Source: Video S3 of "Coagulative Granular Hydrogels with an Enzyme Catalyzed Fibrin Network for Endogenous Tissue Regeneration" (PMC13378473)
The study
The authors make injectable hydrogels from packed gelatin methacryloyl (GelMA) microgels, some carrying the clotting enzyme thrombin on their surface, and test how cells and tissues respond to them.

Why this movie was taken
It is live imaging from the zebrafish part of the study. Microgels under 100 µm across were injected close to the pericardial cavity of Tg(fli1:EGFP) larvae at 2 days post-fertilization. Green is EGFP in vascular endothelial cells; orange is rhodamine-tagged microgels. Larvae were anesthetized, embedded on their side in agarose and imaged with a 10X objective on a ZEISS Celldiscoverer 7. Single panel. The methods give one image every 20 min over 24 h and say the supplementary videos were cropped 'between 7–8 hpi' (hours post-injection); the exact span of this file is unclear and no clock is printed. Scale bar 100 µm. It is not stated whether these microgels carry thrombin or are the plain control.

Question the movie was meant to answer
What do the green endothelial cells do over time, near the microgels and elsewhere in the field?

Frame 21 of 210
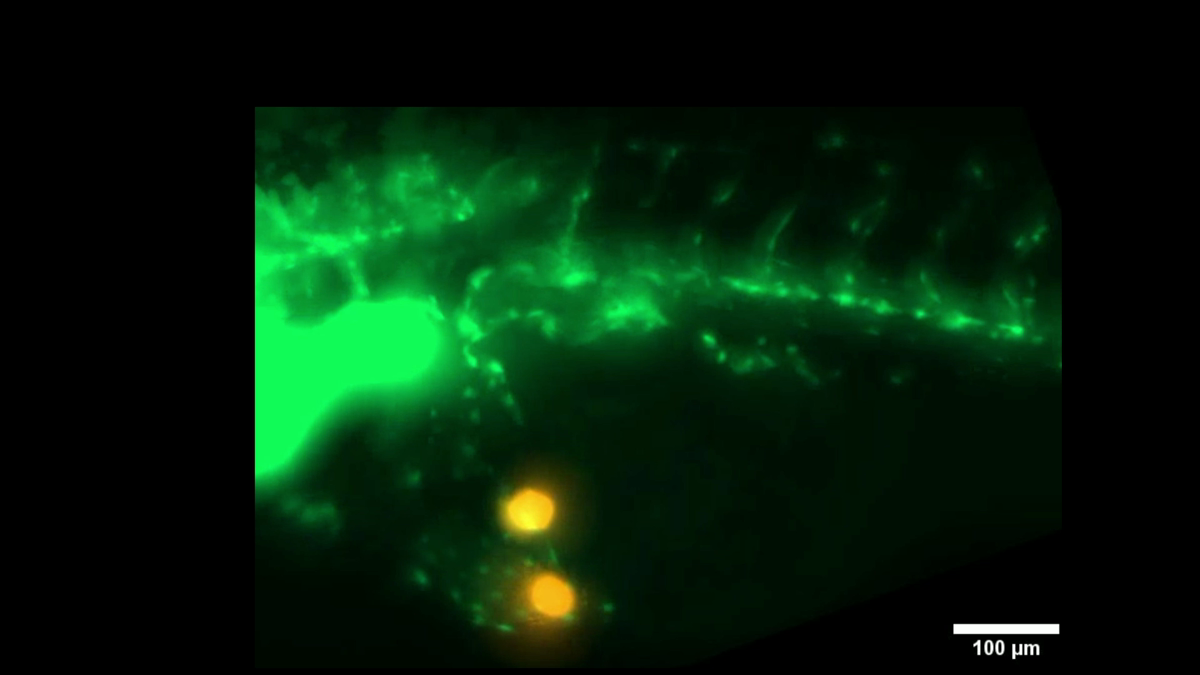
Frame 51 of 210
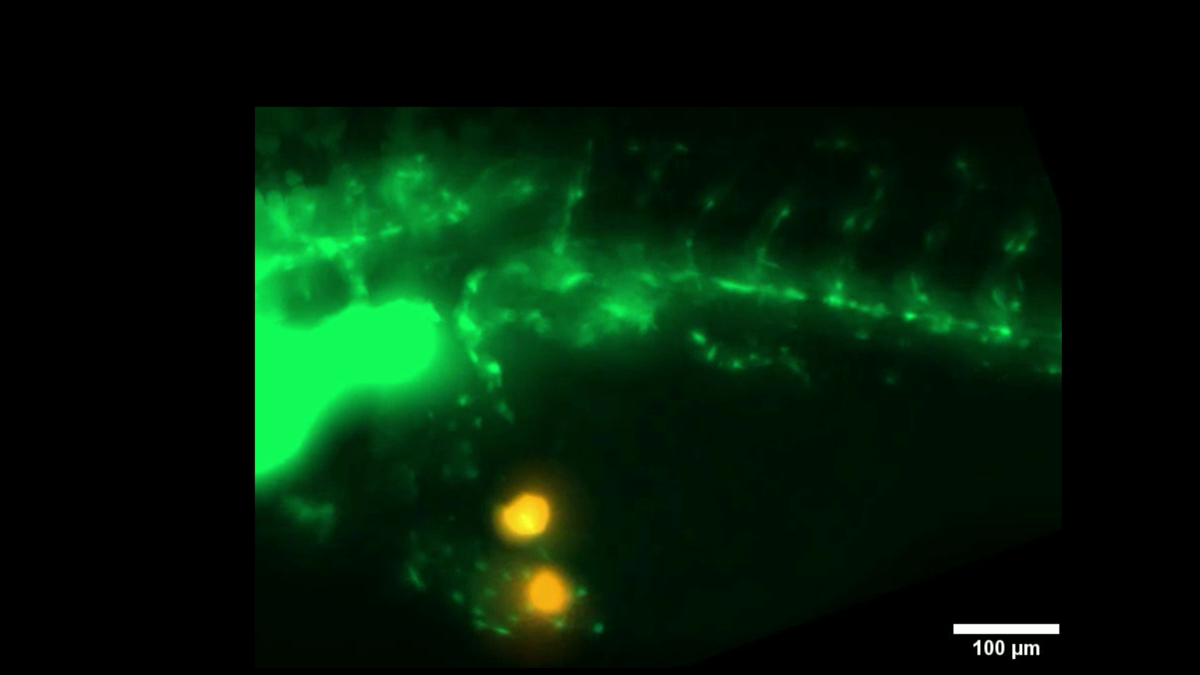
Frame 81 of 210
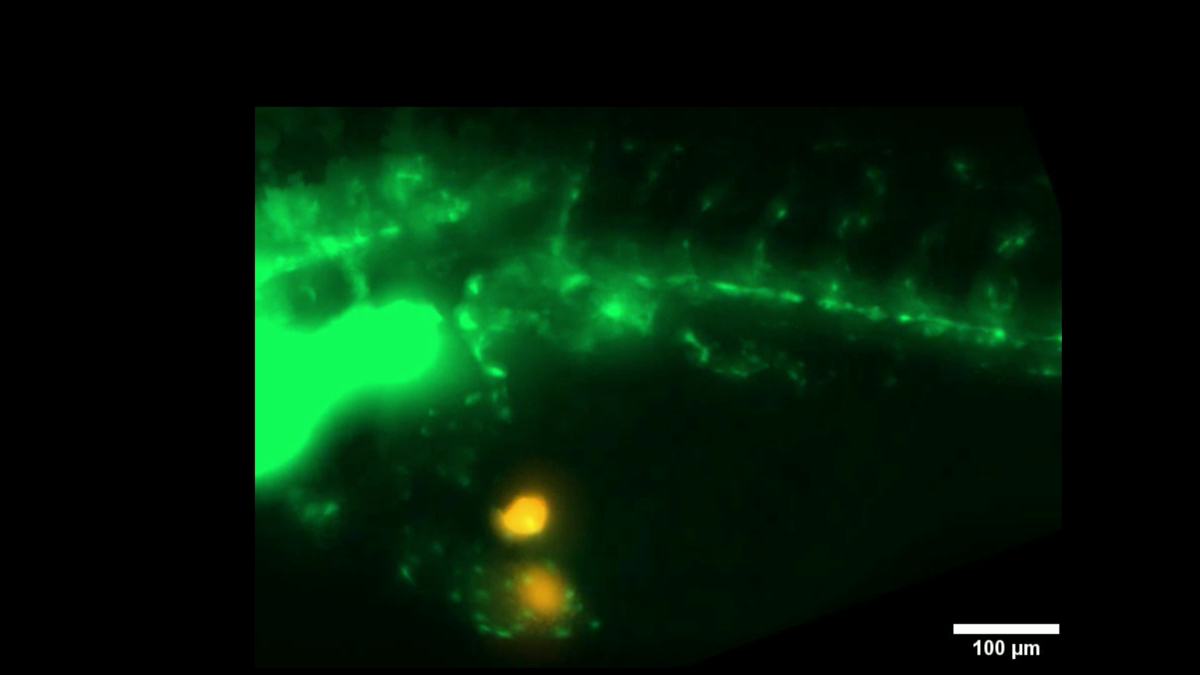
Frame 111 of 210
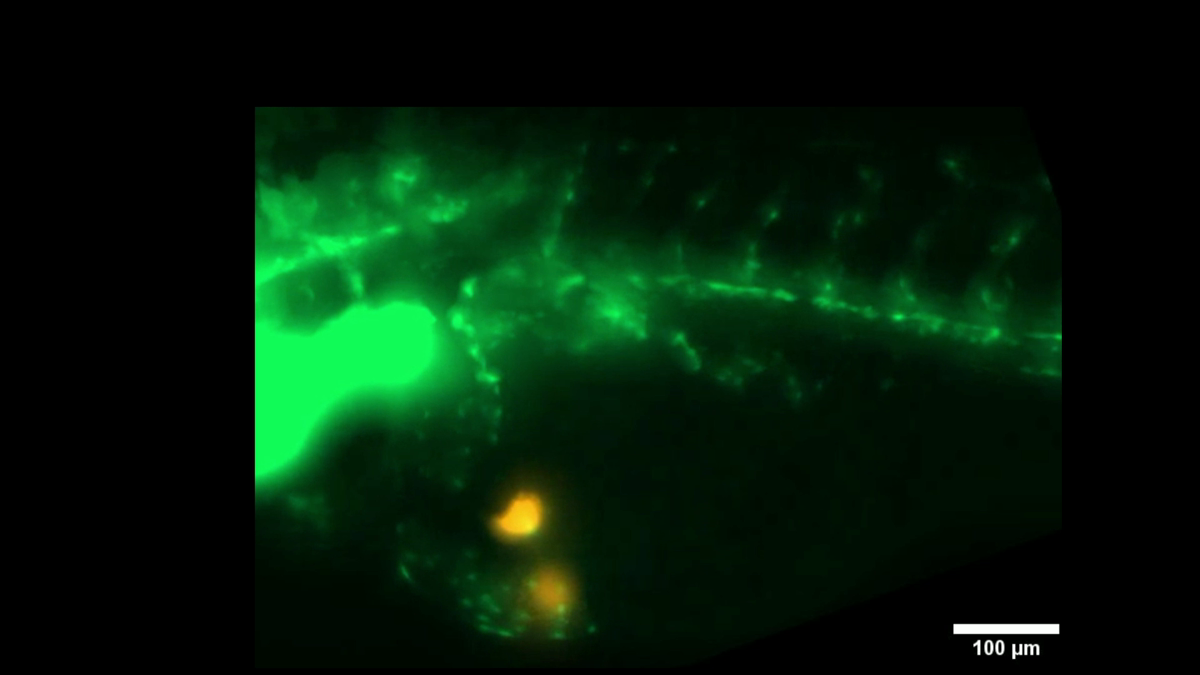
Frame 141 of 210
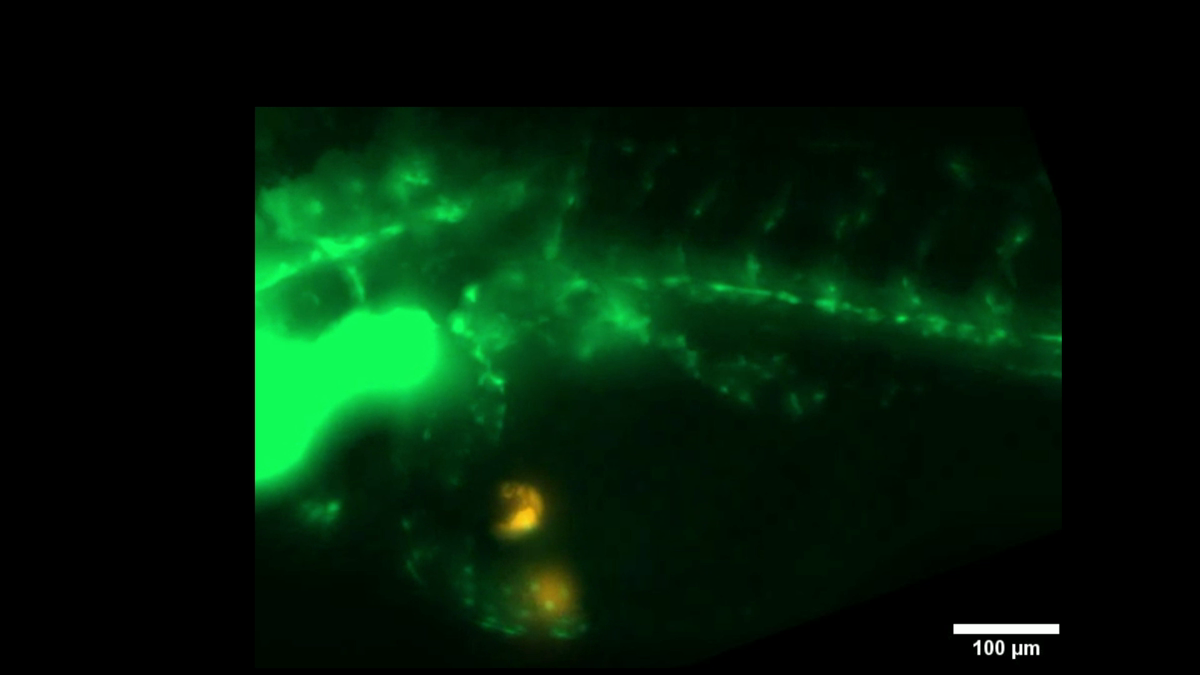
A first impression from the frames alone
One broad fli1-positive sheet may be clearing in the middle, leaving the strand's loop and the arc under the lower gel as its two edges. Seen: early on, faint fli1-positive bodies lie below the strand and head-side of both gels (frames 21-92). They become sparse by about frames 141-171. Over the same period a ventral file and loop form at the dorsal end, and an arc sharpens at the ventral end. The notes treat loop and arc as separate events. Established: the common cardinal vein is a broad endothelial sheet over the yolk at about 2 dpf and later narrows. Inference: both changes could be one vein sheet condensing onto its borders, which would look like gathering at a gel that happens to lie on the border. Bleaching or defocus of dim cells could also make the middle look empty.

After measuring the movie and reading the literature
A normal yolk vein reshaping beside injected gels
The green cells near the gels most likely belong to a broad yolk vein that also shrinks in the two gel-free fish groups pictured in the paper, and in this movie none of ten tracked middle cells moved up into the loop that was proposed as one of its edges.

The mechanism first proposed, a sheet whose cells leave the middle for a loop and an arc, was not borne out in this movie. None of 10 tracked dorsal-patch cells ended in the loop (1 of 10 at the loosest setting), and all 5 tracked neck cells that started there stayed there. Three of 3 fan-interior cells moved nearer the arc, but cells already low in the fan moved ventrally about as far, so the yolk itself may have carried them. Flow, depth and cell identity could not be tested, and no gel-free movie exists.

What is seen is a dotted dorsal patch and a ventral fan, already separated by a nearly empty band in the first of the 21 real images. That band ends no emptier than it began (641, dipping to 75-172, then 673). The upper fan loses half its signal while the yolk and gels jump in the first two steps. It then loses 41%, as trunk vessels lose 40%. The dorsal patch loses 54%, so a modest real loss there is possible. Meanwhile the tail-side strand's tip retracts, a small ring forms at the neck, and the lower rim holds its signal while the trunk fades, though noisily; the head-side border does not gain.

The likeliest identity is the common cardinal vein, which crosses the yolk towards the heart at this age (established knowledge). In the paper's own Fig. 7a, both gel-free groups have the neck and fan at 4-6 HPI and little of it at 24 HPI, and the non-injected 24 HPI larva keeps a thin curved line along the anterior yolk. These are single panels per time point, not followed larvae, so they support ordinary remodelling without proving it in this fish.

Video S2 partly favours the first reader. There two files of cells flank a middle that empties beyond trunk fading (0.041 to 0.003, then 0.024) while the vein narrows. But those edges run dorsoventrally on the head and tail sides, and end with no more signal than they began. Loop and arc in S3 lie nearer the ends of the vein, so 'two edges' probably misplaces the geometry.

The paper cites both movies as network formation around the gel and does not mention this vein in the passages read. A later gel effect remains plausible: its 24 HPI score is higher with gels, and Fig. 7b shows vessels around one. For this movie, ordinary vein remodelling seen through fading and an early shift is the better account. Nearest opened work, PMC2685470, describes this vein's outgrowth up to 48 hpf.

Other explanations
(1) Fading plus an early position jump gives most of the emptier look in S3. For: -41% against -40% trunk; jump at t0-t2. Against: lower rim and strand do not fade in step; dorsal patch loses 54%; S2 shows clearing beyond trunk fading. About 70%; compatible with vein identity.
(2) Gel-directed gathering at the lower gel. For: the arc runs under that gel and its relative signal rises. Against: the fan (2 of 2 gel-free groups) and a thin arc (1 of 2, non-injected 24 HPI) occur without gel; no gathering seen by eye at the upper gel; the fading lower gel unmasks cells. Cannot be excluded, and the paper's gel-dependent ectopic score at 24 HPI (MG 3.2, sham 1.4) is evidence for a later gel effect. About 10%.
(3) Loop and arc from unconnected vessels. No depth or flow data; 0 of 10 tracks link the middle to the loop, which fits this too. About 25%.
(4) Individual cells leaving focus. Group focus ratio is steady, single cells untested. About 15%.
(5) Some bodies are fli1-positive non-endothelial cells. Untested; about 10% for the bulk.

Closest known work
Nearest opened: PMC2685470 (passages; figures not viewed). Same vein and fli1:EGFP reporter: in controls endothelial cells expand out of the CCV and the sinus venosus is fully coated and joined to the heart by 48 hpf. Differs: stops at 48 hpf in the passages read, no later narrowing, no gels.

PMC4689221 (passages): photoconverted CCV cells (n=11) do not enter the sub-intestinal plexus. It cites Helker et al. 2013 on CCV 'lumen ensheathment', probably the closest work, which I did not open and know by title and memory only.

PMC7696531 (opened): nothing on the CCV. Source Fig. 7a: the fan and its loss in gel-free larvae.

Left as new: only a short time-lapse description of the 2-3 dpf stage. I opened no paper measuring this narrowing; that it occurs is established background, so 'already known' rests on that background and Fig. 7a.

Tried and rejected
My first reading that dorsal-patch cells flow ventrally (pairwise mean +0.55 px per image) did not survive longer tracks: 3 ventral, 3 dorsal, 4 neither of 10, median 0. Fan 'condensation' was weakened because interior and lower-fan cells move alike. One cell followed by eye, (463,538) to (428,565), does join the head-side border, a single case. Unmasked box energies suggested a 72% upper-fan loss, replaced by the fixed mask. Spot counts: fixed flat, bleach-scaled noisy. Gross defocus, trunk drift and held frames checked. The trunk is an imperfect fading reference for yolk cells. The S2 profile measure detects a clearing visible by eye, but uses a different box design. Ten searches did not return the CCV papers expected from memory.

